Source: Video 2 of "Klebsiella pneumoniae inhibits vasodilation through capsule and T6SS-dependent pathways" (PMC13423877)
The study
The authors mount small rat mesenteric arteries (second and third order, from male Sprague Dawley rats) on glass cannulas in a pressure myograph, with or without bacteria in the lumen, and test how the vessels respond to drugs that change their diameter.

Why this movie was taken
It shows a control (non-infected) vessel, labelled "Control vessel", as the reference for infected vessels. In the general protocol the vessel is held at 37 °C and 70 mmHg, 10 µM phenylephrine is added to the chamber to produce sustained constriction, then acetylcholine (ACh), which acts on muscarinic M3 receptors of the endothelium, is added to the chamber. A label reads "1µM ACh added". One panel, greyscale infrared transmitted-light view; no fluorescent marker. The authors measure the outer diameter. No clock or scale bar is visible in the two frames seen; frame interval and playback speed are not stated. Whether the phenylephrine step or earlier, lower ACh doses fall within the clip is not stated.

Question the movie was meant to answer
Does the outer diameter of a non-infected vessel change when 1 µM ACh is added, in which direction, by how much, and does any change last?

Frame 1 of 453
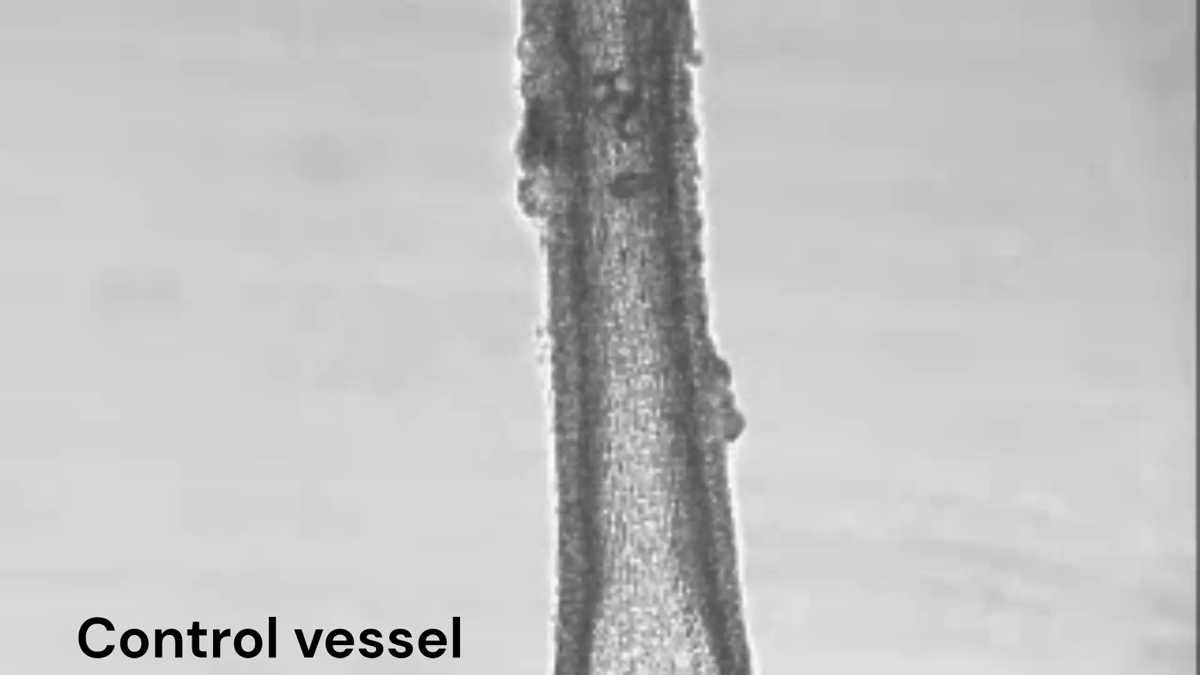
This is a resistance artery from the rat mesentery, one of the small vessels whose diameter sets blood flow to the gut. Circumferentially wrapped smooth muscle makes up most of its wall, and a single endothelial sheet, too thin to resolve here, lines the lumen. Luminal pressure stretches the wall outward, and the muscle opposes it with calcium-driven actomyosin tension. Phenylephrine raises that tension through α1-adrenoceptors. ACh works indirectly: endothelial M3 receptors raise endothelial calcium, and in rat mesenteric arteries the endothelium is known to relax the muscle through nitric oxide and, prominently in small branches, through hyperpolarization spread via potassium channels and myoendothelial junctions. Adding ACh therefore tests whether the endothelium can still command the muscle.

The artery now appears to hold substantial tone: two thick wall bands flank a lumen only about half the outer width along the mid-segment. Probably phenylephrine has already constricted it, though one frame cannot exclude a naturally narrow segment. The artery widens toward one end, which could reflect uneven tone or natural taper. Clumps on the outer surface are probably leftover adventitia or fat. No ACh label has appeared, so this outer diameter serves as the provisional baseline.

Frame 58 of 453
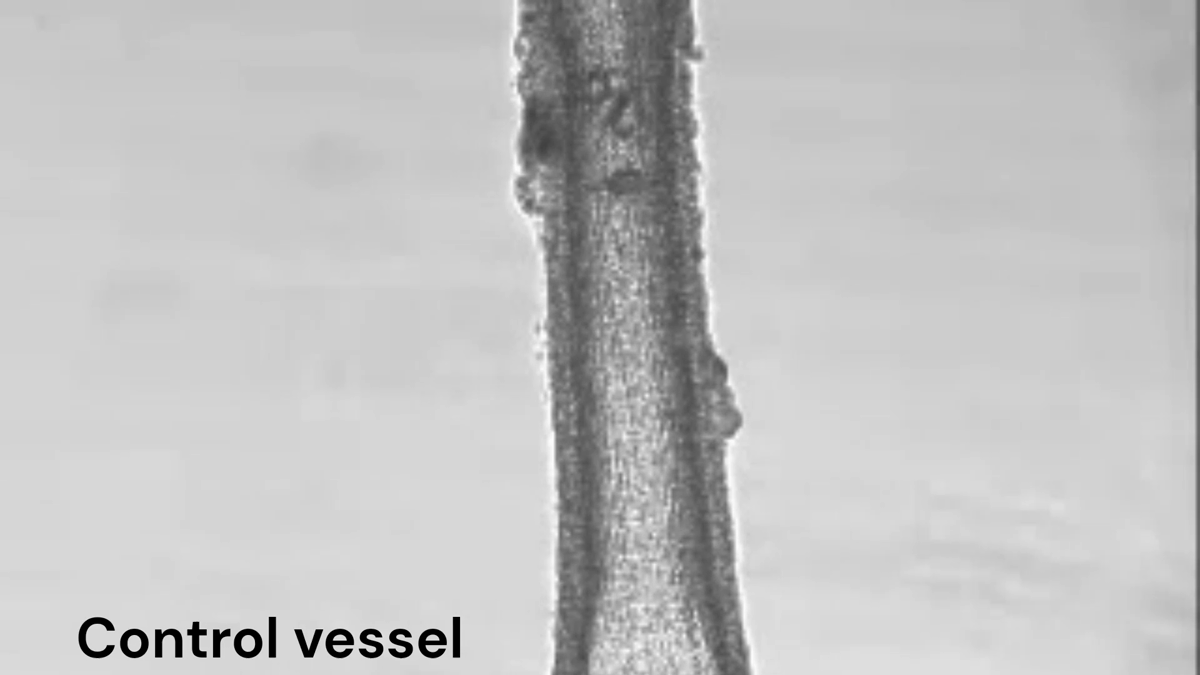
The artery holds its tone on average, but the muscle is not still. The outer diameter rises and falls by about 2–4% in small rhythmic cycles roughly seven frames apart, clearest over the first 45 frames and weaker after that. The two walls move in opposite directions, the lumen narrows and widens with them, and the whole visible segment keeps step, so this is the muscle shortening and yielding rather than the vessel drifting sideways. Averaged over the cycles, diameter and wall thickness match the first frame. No ACh label has appeared, so this stretch firms up the baseline.

The rhythm is probably vasomotion. Rat mesenteric arteries are known to oscillate under micromolar phenylephrine, through cycles of smooth muscle depolarization and L-type calcium channel opening that also need nitric oxide from the endothelium (PMC7418934). It therefore fits phenylephrine being on board, and hints that the endothelium is already in dialogue with the muscle, though nothing here shows calcium or voltage directly. The synchrony suggests that the cells are electrically coupled. The wider end stays wider, which fits fixed taper or stable regional tone equally well.

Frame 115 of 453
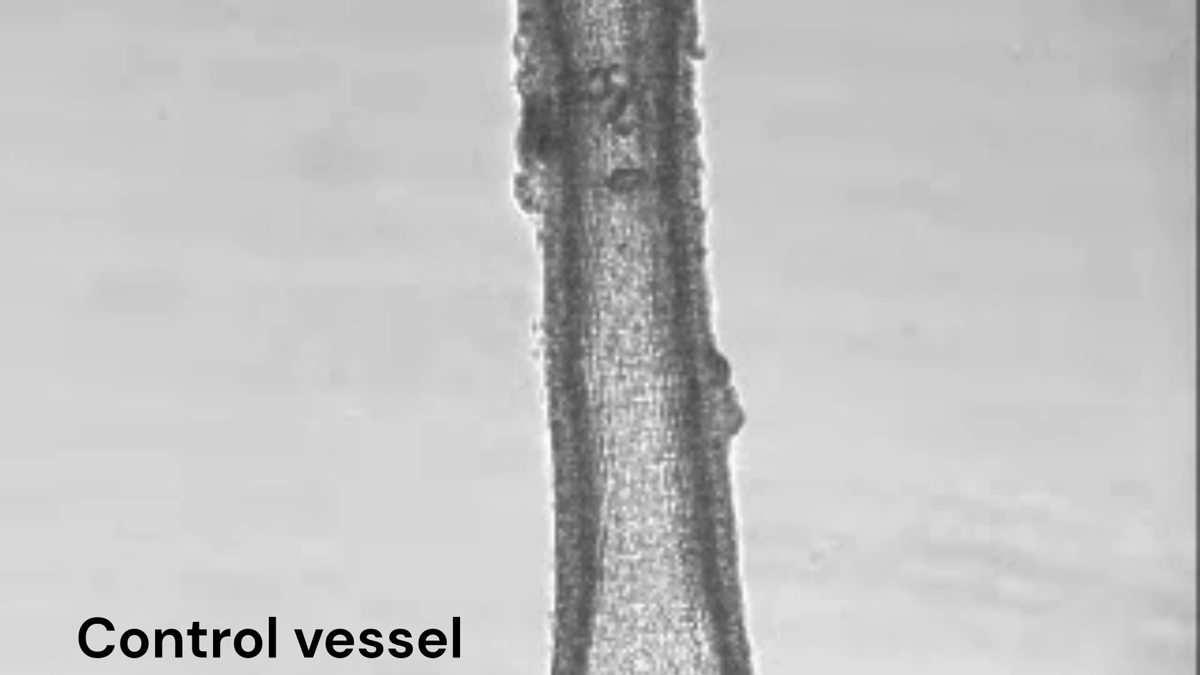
The artery's smooth muscle still holds most of its tone, with thick walls and a narrow lumen throughout, but it has begun to ease. The small vasomotion cycles continue irregularly at first, then fade, and at about frames 92–96 the artery widens by roughly 2–4% in one short step. Both outer edges move apart and the lumen opens with them. The artery keeps that gain for the rest of the interval, longer than any of the earlier cycles lasted. The shift is still small, and the focus changes slightly, so its exact size is uncertain.

A small fall in actomyosin tension would let luminal pressure push the wall outward in this way. It could come from drift in the phenylephrine response, a slower wave of tone replacing the fast rhythm, or a lower, unlabelled ACh dose. With no ACh label shown, the frames cannot assign it to the endothelium. A sustained endothelial response should make both edges continue to separate, with the lumen opening and the wall thinning, whereas a slow wave should reverse.

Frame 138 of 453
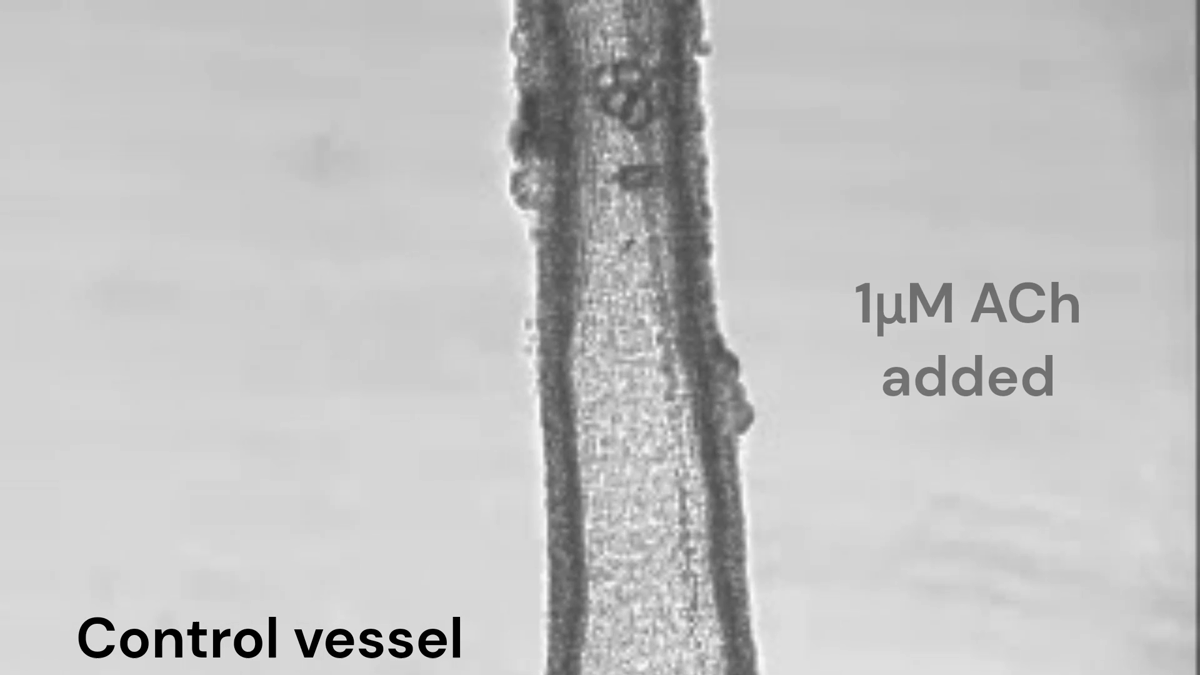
The smooth muscle is now relaxing. Both outer edges move apart by roughly 7–9% along the mid-segment and toward the wider end, the lumen opens by proportionally more, and the wall bands thin, as expected when a wall of nearly constant volume is stretched by luminal pressure. The change builds steadily without reversing, so the slight easing noted earlier was probably the start of a real dilation. The narrower end, with its surface clumps, widens less. Focus also shifts, making wall thickness less reliable than the outer edges.

The 1 µM ACh label appears only at the end, after widening has begun. Either the caption lags the actual addition, or an earlier unlabelled dose or spontaneous loss of tone started the relaxation. If ACh is responsible, endothelial nitric oxide and hyperpolarization are probably lowering muscle calcium and myosin phosphorylation, but this timing alone cannot prove it. Slow vasomotion remains possible until the dilation is seen to last.

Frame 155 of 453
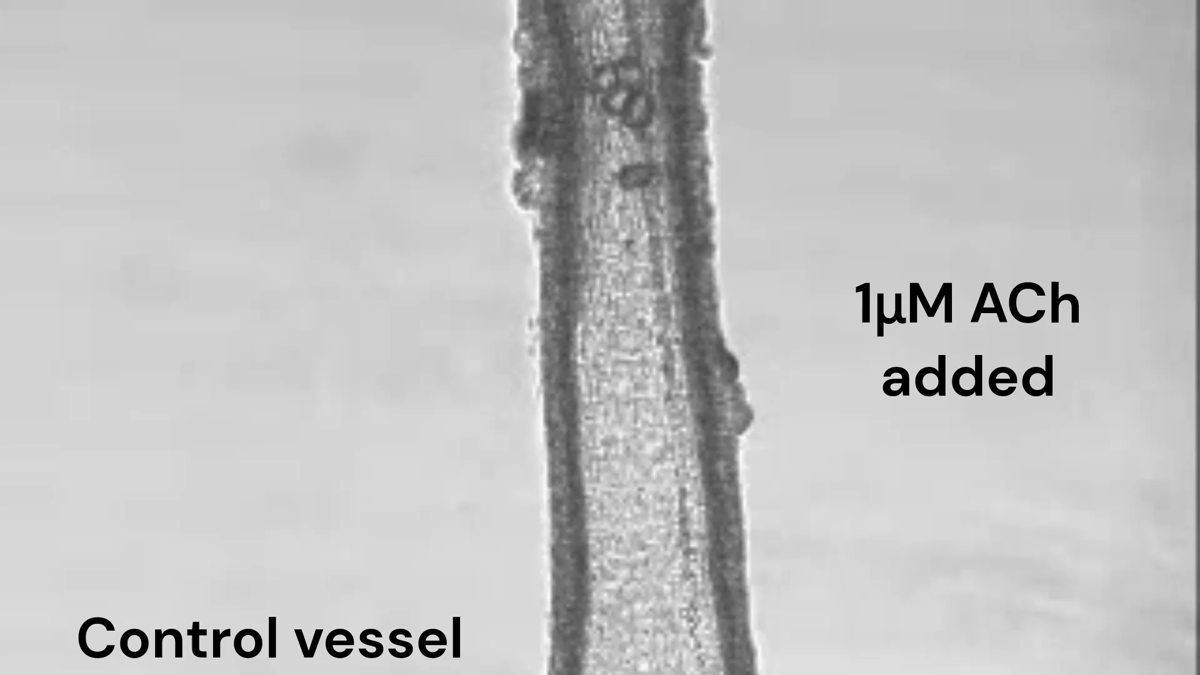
The smooth muscle first relaxes a little further, then partly recontracts. The artery widens to about 13% above baseline near frame 142, just as the ACh label becomes fully visible. Both walls then move back inward until about frame 153, giving up nearly half of that gain, and the lumen narrows with them. In the last two frames the walls start to separate again, so the diameter ends close to where the interval began. The net standstill therefore hides a crest, a recoil and a new turn outward.

The recoil shows that the muscle can still shorten against luminal pressure, so a constrictor drive, probably phenylephrine, is still acting. It also means that the early widening was not a maintained relaxation; it behaves more like a slow wave of tone or a brief disturbance, perhaps from handling the bath, though no frame shows the cause. If the caption marks the true moment of addition, ACh probably still has to mix through the chamber and cross the adventitia and muscle to reach endothelial M3 receptors, and the turn outward at the end could be its first effect.

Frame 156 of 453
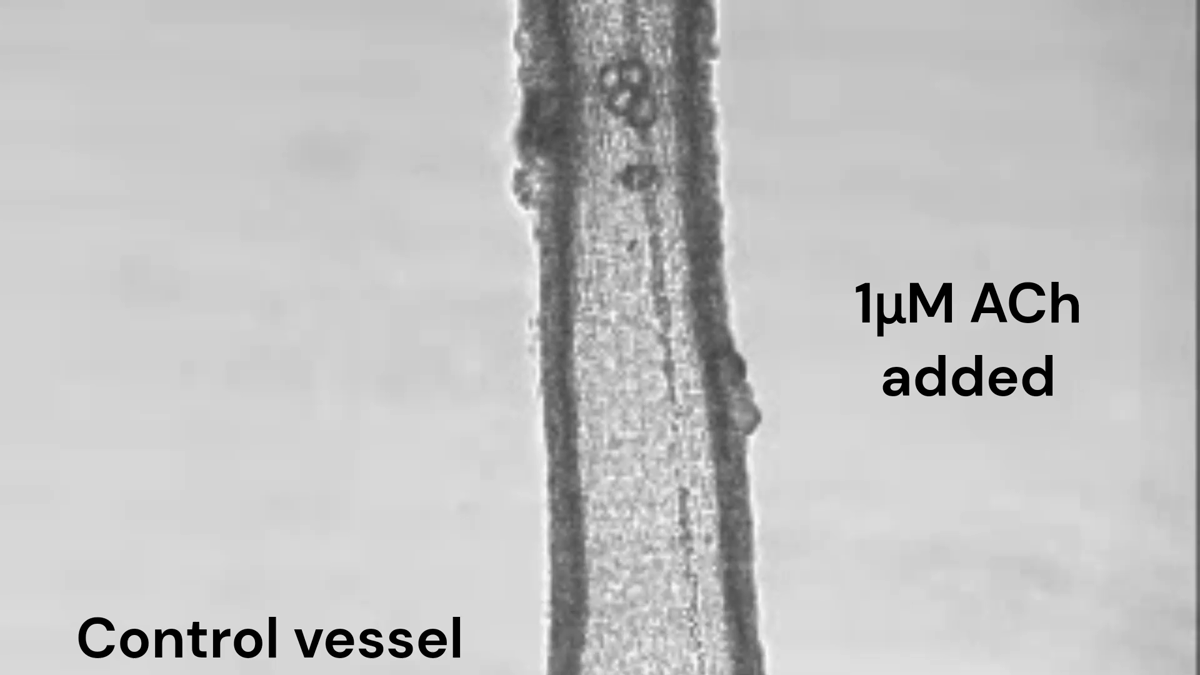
The smooth muscle yields quickly, carrying on the outward turn that began a frame or two earlier and ending the partial recontraction. Within one frame the outer diameter grows by roughly 4–6%, and the lumen by about 10–20%, which takes the artery past its earlier crest. One wall and its attached surface clump move outward while the opposite wall barely shifts, so the artery is dilating rather than drifting sideways. The narrower end, which lagged during the early widening, now widens by a similar proportion, so the whole visible segment is yielding together.

This step follows the full ACh label and is far steeper than the earlier widening or any vasomotion cycle. It fits ACh reaching the endothelium, where M3-driven nitric oxide and hyperpolarization probably lower muscle calcium and let pressure push the wall out. The earlier widening before the label still lacks a firm cause. One frame cannot show that the gain will last, and since the frame interval is unknown, the step does not give the real speed of relaxation. A thin line on the vessel comes into sharper focus.

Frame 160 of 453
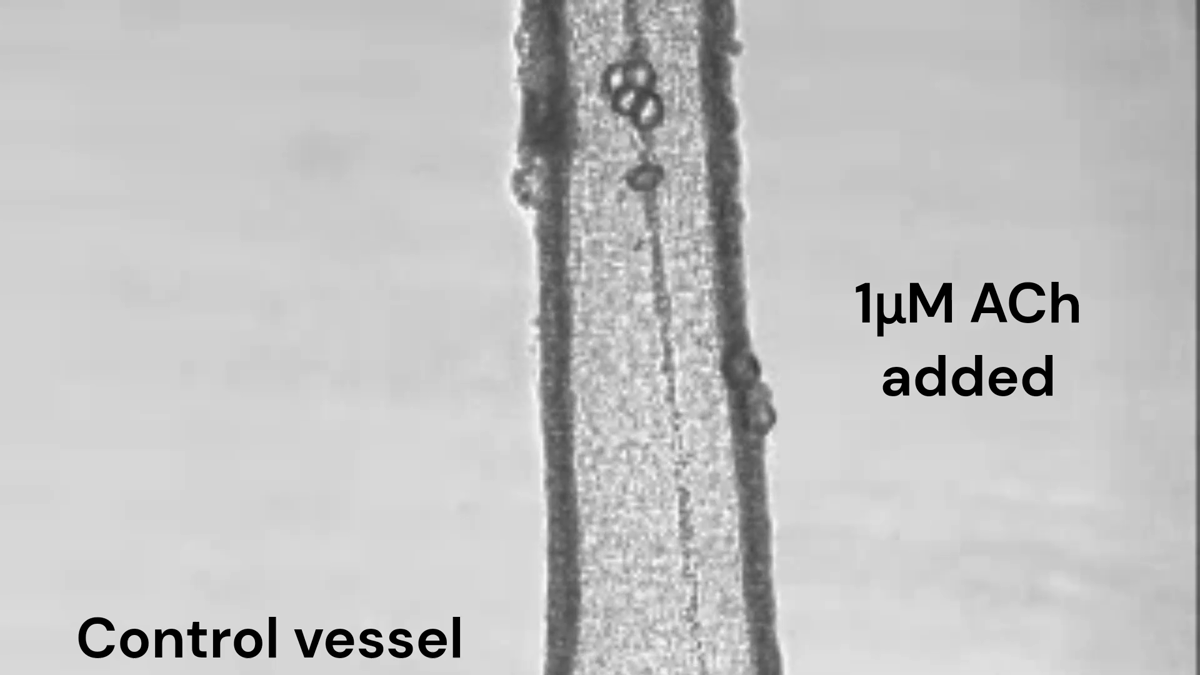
The smooth muscle keeps relaxing at a fairly even pace. Outer diameter grows by about 10–12% and the lumen by about 20–30% over four frames, with no pause or reversal. The previous step therefore looks like the start of this fast phase rather than an isolated jump, though undisclosed frame spacing still prevents a true rate.

The narrower end dilates alongside the rest, so relaxation involves the whole visible segment. In rat mesenteric arteries, ACh dilation is known to travel millimetres along the vessel, probably through gap junctions and the endothelium (PMC6221078), which could coordinate this; ACh in the bath could equally reach all regions together. The timing after the label favours endothelial M3 signalling, but the movie has no endothelium-removed control.

One wall again moves most, perhaps because the artery is bowing as it widens. The round bodies and thin line overlying the lumen shift sideways much less than that wall but sharpen, so they probably sit on the near or far surface, which dilation may be carrying toward focus.

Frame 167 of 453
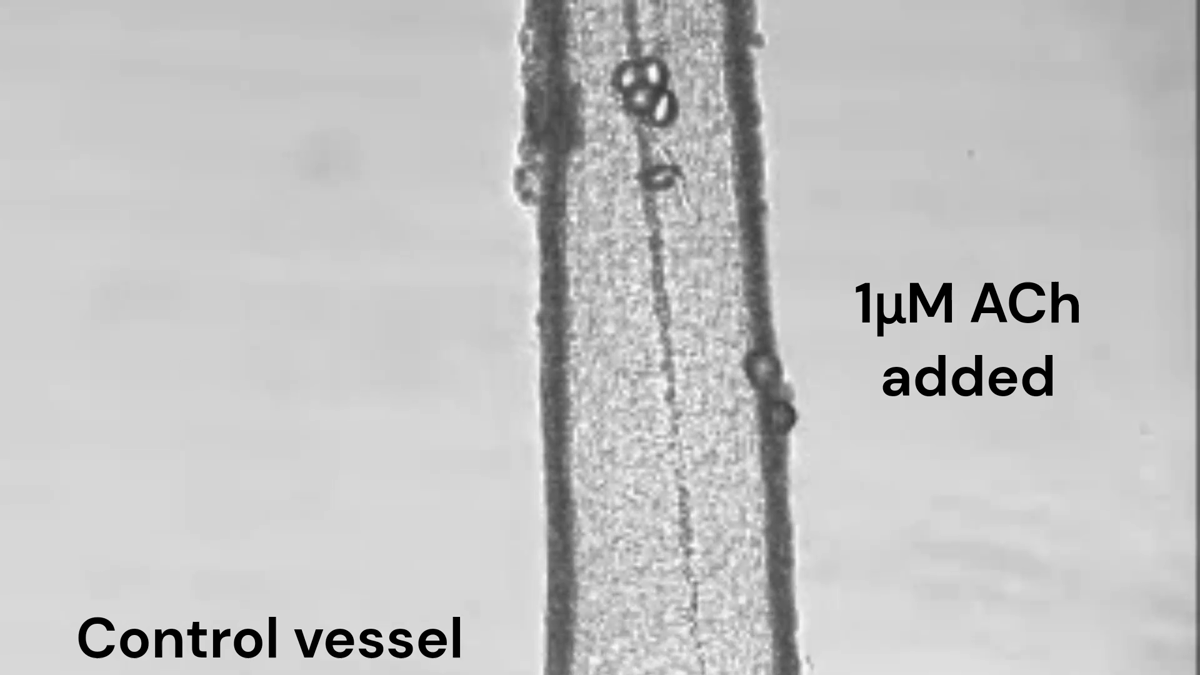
The smooth muscle is still giving way, and the artery dilates along its whole visible length without reversal. Outer diameter grows by about another 10% along the mid-segment, the lumen by about 20%, and the walls thin. The gain per frame is roughly half that of the last interval, so the response may be easing toward a new balance. As radius rises at fixed pressure, the wall must carry more tension, and stretched elastin and collagen probably take over load the muscle is giving up. Unknown frame spacing leaves the slowing uncertain.

The narrower end now gains slightly more, proportionally, than the wider end, flattening the taper. Part of that taper was therefore probably stronger constriction rather than fixed anatomy. Continued dilation under ACh makes a brief vasomotion crest less likely and fits sustained endothelial drive.

The round bodies move about half as far as the more mobile wall, following the vessel's midline. This supports their attachment to the near or far surface, probably as residual fat or adventitia.

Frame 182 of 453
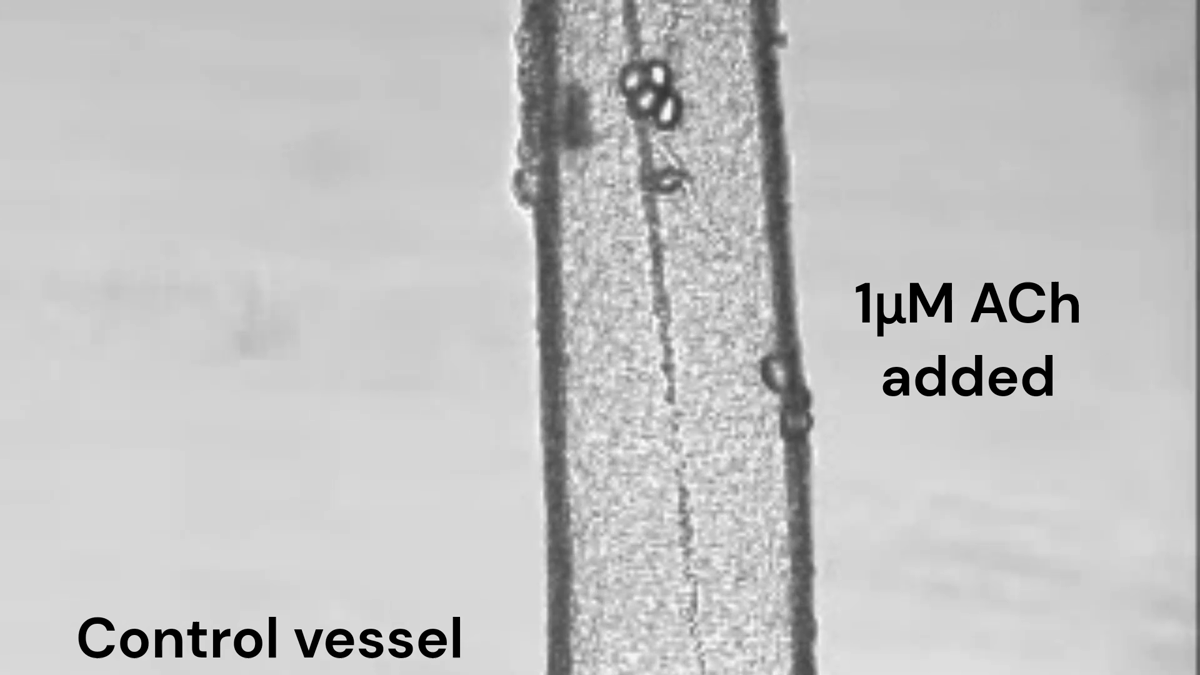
The smooth muscle keeps losing tension, but more gradually. Along the mid-segment the outer diameter grows by about another 11–12% and the lumen by nearly 20%, with walls thinning, spread over fifteen frames without reversal. If frames are evenly spaced, this continues the slowing. In perfused tissue, that lumen gain alone would roughly double conductance, since flow depends on about the fourth power of radius.

The narrower end widens by about 11%, the wider end by only about 8%, so the taper almost disappears. This strengthens the view that most of it was uneven muscle tone. The wider end is probably nearing the limit set by stretched collagen and elastin, while the more constricted end still has tone to release, as expected if endothelial M3 signalling continues.

A dark patch that overlapped the wall at the narrower end now lies over the lumen. The wall beside it has hardly moved, so the patch has travelled inward with the stretching surface of the vessel, which places it on the near or far side as attached tissue. No final plateau has yet appeared.

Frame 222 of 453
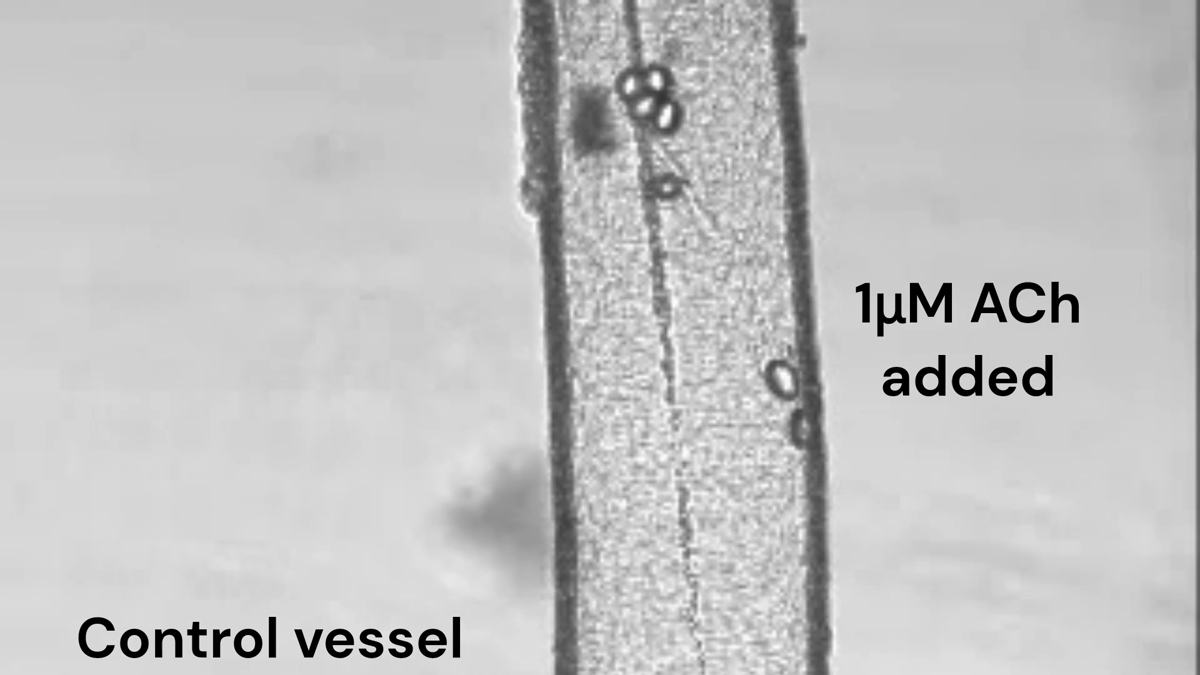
The smooth muscle gives up its last readily released tone, and the artery settles toward a wide plateau. Outer diameter grows by another 5–6% along the mid-segment and the formerly narrower end, but only about 3–4% toward the other end. Most of the gain comes in the first half of the interval, and the edges then hold nearly still. The vessel is now almost a uniform tube, so nearly all of the original taper was uneven muscle tone.

The outer diameter is now roughly 1.6 to 1.75 times baseline along the mid-segment, and about 1.5 times at the end that began wider. Pressure is probably now borne mostly by stretched elastin and collagen, with muscle activation low while endothelial M3 drive continues against any phenylephrine. Without a calcium-free maximum, residual tone cannot be excluded. The artery shows neither recoil nor the small rhythmic cycles seen at baseline, which argues against vasomotion as the explanation for the dilation.

The wall has moved outward past the small round bodies on its edge, leaving them over the lumen, as expected for fat or adventitia on the near or far surface.

